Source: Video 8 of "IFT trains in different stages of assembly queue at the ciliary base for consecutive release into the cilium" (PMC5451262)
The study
The authors film fluorescently tagged IFT proteins in living cells, mainly the green alga Chlamydomonas reinhardtii, and use focused laser bleaching to study how IFT trains are put together. Trains travel from the flagellar base to the tip (anterograde) and back (retrograde); a pool of IFT proteins surrounds each basal body.

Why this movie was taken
It compares two proteins in one cell. The strain is a fla3 ift140 double mutant expressing KAP-GFP (left panel; a subunit of the anterograde motor kinesin-2) and IFT140-mCherry (right panel, labelled IFT140-mC; an IFT-A protein). Both panels show the same cell by TIRF microscopy, in greyscale. Chlamydomonas cells adhere to the glass by their two flagella. In this assay a brief laser pulse bleaches the pool at one of the two basal bodies; the other side is the control. Which side is hit is not stated. Recorded at 10 fps, played at 20 fps; timer mm:ss, 00:00 to 00:19. No scale given.

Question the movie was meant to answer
After the pool at one flagellar base is bleached, what happens to the traffic of each protein in the attached flagellum, and how do the two proteins compare?

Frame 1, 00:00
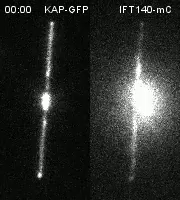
This Chlamydomonas cell is gripping the glass with its two flagella, which run in opposite directions from neighbouring basal bodies. IFT proteins gather in a pool around each basal body and are built into trains. Kinesin-2, which contains KAP, hauls the trains to the tip; dynein brings them back. IFT140 belongs to IFT-A, which other work finds in outgoing as well as returning trains (PMC11349379), so it should report traffic both ways. Earlier work also indicates that in Chlamydomonas kinesin-2 leaves the train at the tip and diffuses home (PMC5662288).

Bleaching one pool asks where new trains get their subunits. If the pool supplies them, dim trains should enter that flagellum; when brightness recovers will show how quickly each protein is replaced from the cell body or returning trains.

For now, both flagella carry both proteins, and neither shows an obvious gap in traffic. KAP-GFP fills them to the tips, brightest at one tip, and concentrates at the bases, where the two pools merge into one spot. IFT140-mCherry fades toward the tips, and a bright stretch near the base of the other flagellum may be trains setting out or returning; one frame cannot give direction. The pools themselves are hidden by saturated glow, probably mostly chlorophyll autofluorescence from the cell body, so IFT140 must be judged along the flagella.

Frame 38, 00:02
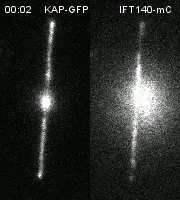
Kinesin-2 trains are leaving the basal pools normally, and the bleaching pulse has not come yet. In the flagellum with the bright IFT140 stretch near its base, several KAP trains set out between about 1 and 2.5 s. Meanwhile that half of the basal spot dims by roughly a tenth and the other half brightens slightly, so the rounder outline probably reflects pools trading material with trains.

Farther along the same flagellum, KAP and IFT140 run outward together at about a quarter to a third of the flagellum's length per second and reach the tip shortly after 00:02. This shows motor and IFT-A travelling on the same trains, and IFT140 then collects at that tip. In the opposite flagellum KAP trains also move tipward.

A KAP spot about a third of the way out from the base, within the IFT140-rich stretch, starts to hold still near 00:02 and may be a paused train. The cell body's glow in the IFT140 channel declines slowly, consistent with gradual bleaching of its autofluorescence, and still hides the IFT140 pools.

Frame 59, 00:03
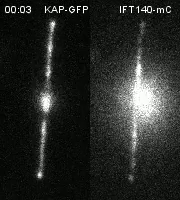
Both pools are still unbleached and both flagella keep normal outgoing traffic. On the side with the IFT140-rich stretch, KAP trains that left the base earlier have reached mid-shaft by the end of the interval. IFT140 delivered to that tip stays there for about 1.5 s, as expected while arriving trains are rebuilt for the return trip. In the opposite flagellum KAP trains move slowly outward past the inner third, and an IFT140 train reaches the tip late.

KAP stays thin just outside both bases, but these stretches brighten as trains pass and thin again behind them. The flagella probably also lift off the glass there, partly out of the TIRF field, so thinness at the base is not by itself a sign of missing trains. The KAP spot within the IFT140-rich stretch remains parked, consistent with a paused train.

The half of the basal KAP spot on that side keeps dimming a little. No laser flash has appeared, so this is departing trains or ordinary fading, not the pulse.

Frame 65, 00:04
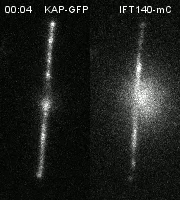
The bleaching pulse strikes now: laser light saturates both channels for about a quarter of a second at 00:04. When imaging returns, the half of the basal KAP spot serving the flagellum with the IFT140-rich stretch has lost more than half its brightness, while the other half has lost about a quarter. That identifies the bleached side; the opposite flagellum is the control, though its pool was probably clipped by the beam's edge.

KAP along both shafts keeps its brightness across the pulse, which argues against a shift of the cell or focus. Trains that had already left are therefore still labelled in both flagella. On the bleached side, KAP drops in the short piece between the pool and the parked spot, the start of the expected gap. On the control side KAP runs unbroken from the base.

IFT140 persists along both flagella. The cell body's glow falls by about a third, probably because its autofluorescence was bleached, so the IFT140 pool itself still cannot be read.

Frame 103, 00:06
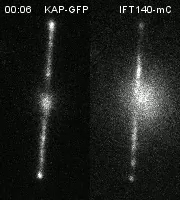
Labelled trains that set out before the pulse are running off the end of the bleached flagellum, and none follows them from the base. KAP spots move to the tip at about a quarter of the flagellum's length per second, the last bright ones passing mid-shaft between about 00:05 and 00:06, and the tip brightens as they arrive. Behind them the shaft keeps only a smooth, dimmer KAP signal. It may be kinesin-2 released at the tip and diffusing home, which other work describes in Chlamydomonas (PMC5662288), and it would blur the edge of a bleached gap.

IFT140 shows the same thing more clearly: trains cross the outer shaft with KAP and reach this tip near 00:05 and 00:06, and the shaft behind them darkens. The IFT140-rich stretch near the base stays in place, as does the KAP spot parked in it.

In the control flagellum KAP trains continue to leave the base, and one bright train carrying both proteins runs to the tip by about 00:06. The bleached half of the basal KAP spot is already brightening, so kinesin-2 is being replaced there within seconds.

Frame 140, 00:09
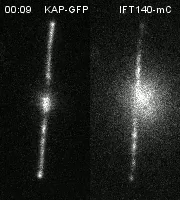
The bleached flagellum is in its gap: almost no labelled train crosses its outer shaft toward the tip. For about 3.5 s after the pulse KAP next to its base stays low. From about 7.6 s a faint KAP signal leaves the pool, and by 00:09 it is roughly a third of the way out, probably the first train built with unbleached kinesin-2. That half of the basal KAP spot has regained about half of what it lost, steadily rather than in a jump. Replacement from the cell body is likely; the outgoing control pool may contribute.

IFT140 now moves the other way there. Faint spots leave the tip and run toward the base at about a third of the flagellum's length per second, and the tip loses nearly half its IFT140. Trains labelled before the pulse are coming home, with none replacing them.

In the control flagellum KAP trains keep leaving the base every second or two, while an IFT140 spot creeps outward past the inner third. The late brightening of the basal spot is small and comes with a slight rise in cell-body glow, so a small shift of the cell may add to it.

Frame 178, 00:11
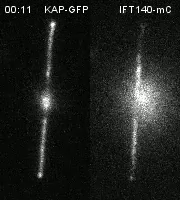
Kinesin-2 traffic resumes in the bleached flagellum before IFT140 traffic does. A faint KAP train passes the parked spot, crosses mid-shaft near 10.7 s and reaches the outer shaft about half a second later. No IFT140 train can be made out with it. The only clear IFT140 movement there is a returning train that slows as it enters the IFT140-rich stretch, and the tip's IFT140 falls to about a quarter of its level at 00:06. With no arrivals, that tip is being emptied by retrograde transport. The bleached half of the basal KAP spot keeps rising.

The control flagellum shows why a single gap needs caution. A KAP train crosses its inner shaft with little visible IFT140, so trains lit mainly by KAP are not unique to the bleached side. Its separate IFT140 spots merge because one has crept slowly outward while others come inward. At about 11.4 s a bright train carrying both proteins pulls away from the merged signal toward the tip, so the pile-up looks like trains stalling and then restarting.

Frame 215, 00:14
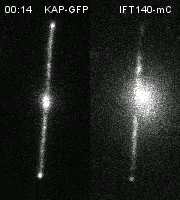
Stalled material begins to move again in the bleached flagellum. The KAP spot parked since about 00:02 and IFT140 from the stretch around it set off together toward the tip near 13.7 s. Because both were waiting there before the pulse, this train may carry old label and need not show that the IFT140 pool has recovered. The outer shaft and tip are still at their lowest IFT140 level, with no outgoing IFT140 train there since about 00:06.

At about 14 s KAP also starts outward from the bleached pool and fills the thin stretch outside that base, a clearer sign of renewed kinesin-2 supply. The basal spot and the cell body's glow brighten together by several percent at that moment, so closer contact with the glass may add to it.

In the control flagellum the train carrying KAP and IFT140 reaches the tip at about 13 s and stays there. In other Chlamydomonas cells, trains wait at the tip while they are taken apart and rebuilt for the return trip (PMC5662288).

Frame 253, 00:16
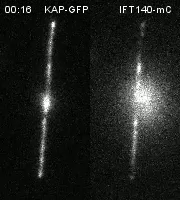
Labelled IFT140 trains cross the outer shaft of the bleached flagellum again. The train that restarted near 13.7 s carries IFT140 and KAP past mid-shaft at about 15.3 s and to the tip by about 16.2 s, where IFT140 more than doubles after several seconds near its minimum. This is some 9 s after the last labelled IFT140 train arrived, though its cargo may be material stalled since before the pulse.

A second train is stronger evidence for fresh supply: its KAP left the bleached pool near 14 s and creeps through the inner third, where IFT140 joins the moving spot from about 15.6 s. The compact IFT140 spot in the static stretch is this slow train. It speeds up near 16.6 s. Since the glow hides IFT140 closer in, it may have come from the pool or been picked up from the stretch.

The control tip is unloading: its IFT140 falls steeply, some of it running back along the shaft, and KAP dims too. Near 00:16 a control train carrying both proteins stops just outside the base.

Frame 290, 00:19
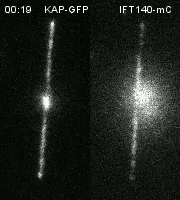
Both proteins now ride out of the bleached flagellum's base region to the tip. The train that had been creeping through the IFT140-rich stretch runs away from it, KAP and IFT140 together, at close to 30% of the flagellum's length per second, and reaches the tip by about 18.6 s. Fainter trains follow it in both channels. The compact IFT140 spot therefore loosens because its train has left, and the stretch behind it is dimmer than before the pulse. IFT140 in the outer shaft remains sparser than KAP, which also fills the spaces between trains, as expected if free kinesin-2 diffuses there.

In the control flagellum the spot carrying both proteins outside the base stays put until about 00:18, then moves slowly outward. A stall is likely, possibly where the flagellum meets the glass. Farther out, an IFT140 train runs toward the control tip, the first bright one there since about 00:12.

Such long intervals without a pulse limit what one gap can prove. The order on the bleached side is still KAP first and IFT140 several seconds later.

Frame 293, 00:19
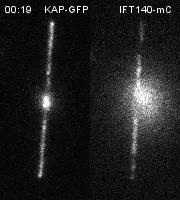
Both flagella stay supplied with KAP and IFT140, and nothing in this last 0.2 s changes the picture. A train moving at about 2 µm/s would advance only about 0.4 µm in that time, so the small changes in spot brightness cannot show direction. IFT140 thins just outside the control base, but only in the final frame, so this is not evidence of a bleached gap.

On the bleached side, IFT140 remains split into a bright part near the base and a faint patch near the tip, where labelled trains have recently arrived. KAP bridges the dark shaft between them. KAP can fill spaces without IFT140 if kinesin-2 released at the tip diffuses back, as earlier work indicates (PMC5662288); trains lit mainly by KAP are an alternative. Because such diffusion would hide a bleached gap, the case for faster KAP recovery rests on moving trains and on the refilled basal spot, not on this continuous signal.

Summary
This Chlamydomonas cell grips the glass with two flagella, each served by an IFT pool at its basal body. Kinesin-2, marked by KAP-GFP, carries trains to the tip; dynein returns them, and IFT140 rides both ways. Up to 00:04 trains carrying both proteins run tipward. At about 4.0 to 4.3 s a laser pulse saturates both channels. The half of the basal KAP spot serving the flagellum with the IFT140-rich stretch then loses more than half its brightness, the control half about a quarter, while KAP in the shafts is unchanged. Trains already on the way reach the bleached flagellum's tip by about 00:06. Then labelled outgoing traffic there nearly stops, and IFT140 is seen returning from the tip. A faint KAP train leaves the bleached base at about 7.6 s and crosses mid-shaft near 10.7 s. IFT140 next crosses mid-shaft near 15.3 s, and a second train with both proteins reaches the tip near 18.6 s. The control flagellum keeps sending KAP trains.

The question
The movie shows a gap in labelled anterograde traffic after the pool is bleached, short for KAP and longer for IFT140. KAP leaves the base again about 3.5 s after the pulse, and its pool half recovers with a half-time of roughly 3 s. At mid-shaft the gap between labelled trains lasts about 4 to 5 s for KAP and about 10 s for IFT140. This fits trains being built from the pool, with kinesin-2 replaced faster than IFT-A. The limits are real: the first KAP train is faint, the IFT140 pool is hidden by glow, the first IFT140 train may be material stalled before the pulse, and bright IFT140 trains in the control flagellum are themselves about 7 s apart. One cell supports the order better than the exact times.

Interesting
1. An IFT140-rich stretch stays near the bleached flagellum's base, with a KAP spot parked in it from about 00:02 to 00:13. A returning IFT140 train slows on entering it and outgoing trains creep through it, so trains probably stall there. I am confident of the pausing, unsure why. Adhesion is one candidate: in gliding cells trains pause when their membrane cargo sticks to the glass (PMC3679542). A membrane marker and bleaching the stretch itself would test this.

2. The bleached flagellum's tip loses IFT140 from about 00:06 to 00:11 and refills only from about 00:16. Retrograde trains kept exporting it while no labelled trains arrived, so tip content may follow base supply with a delay. Confidence is moderate, since fading during imaging adds to the loss. Bleaching both pools, with an unbleached cell as control, would test it.

3. In the control flagellum a train carrying both proteins reaches the tip at about 13 s, and IFT140 there falls from about 15 s. That roughly two-second stay is of the same order as the 3 s measured for IFT27 trains elsewhere (PMC5662288). It is a single event, so confidence is low; two-colour kymographs of many cells could measure each protein's dwell time.

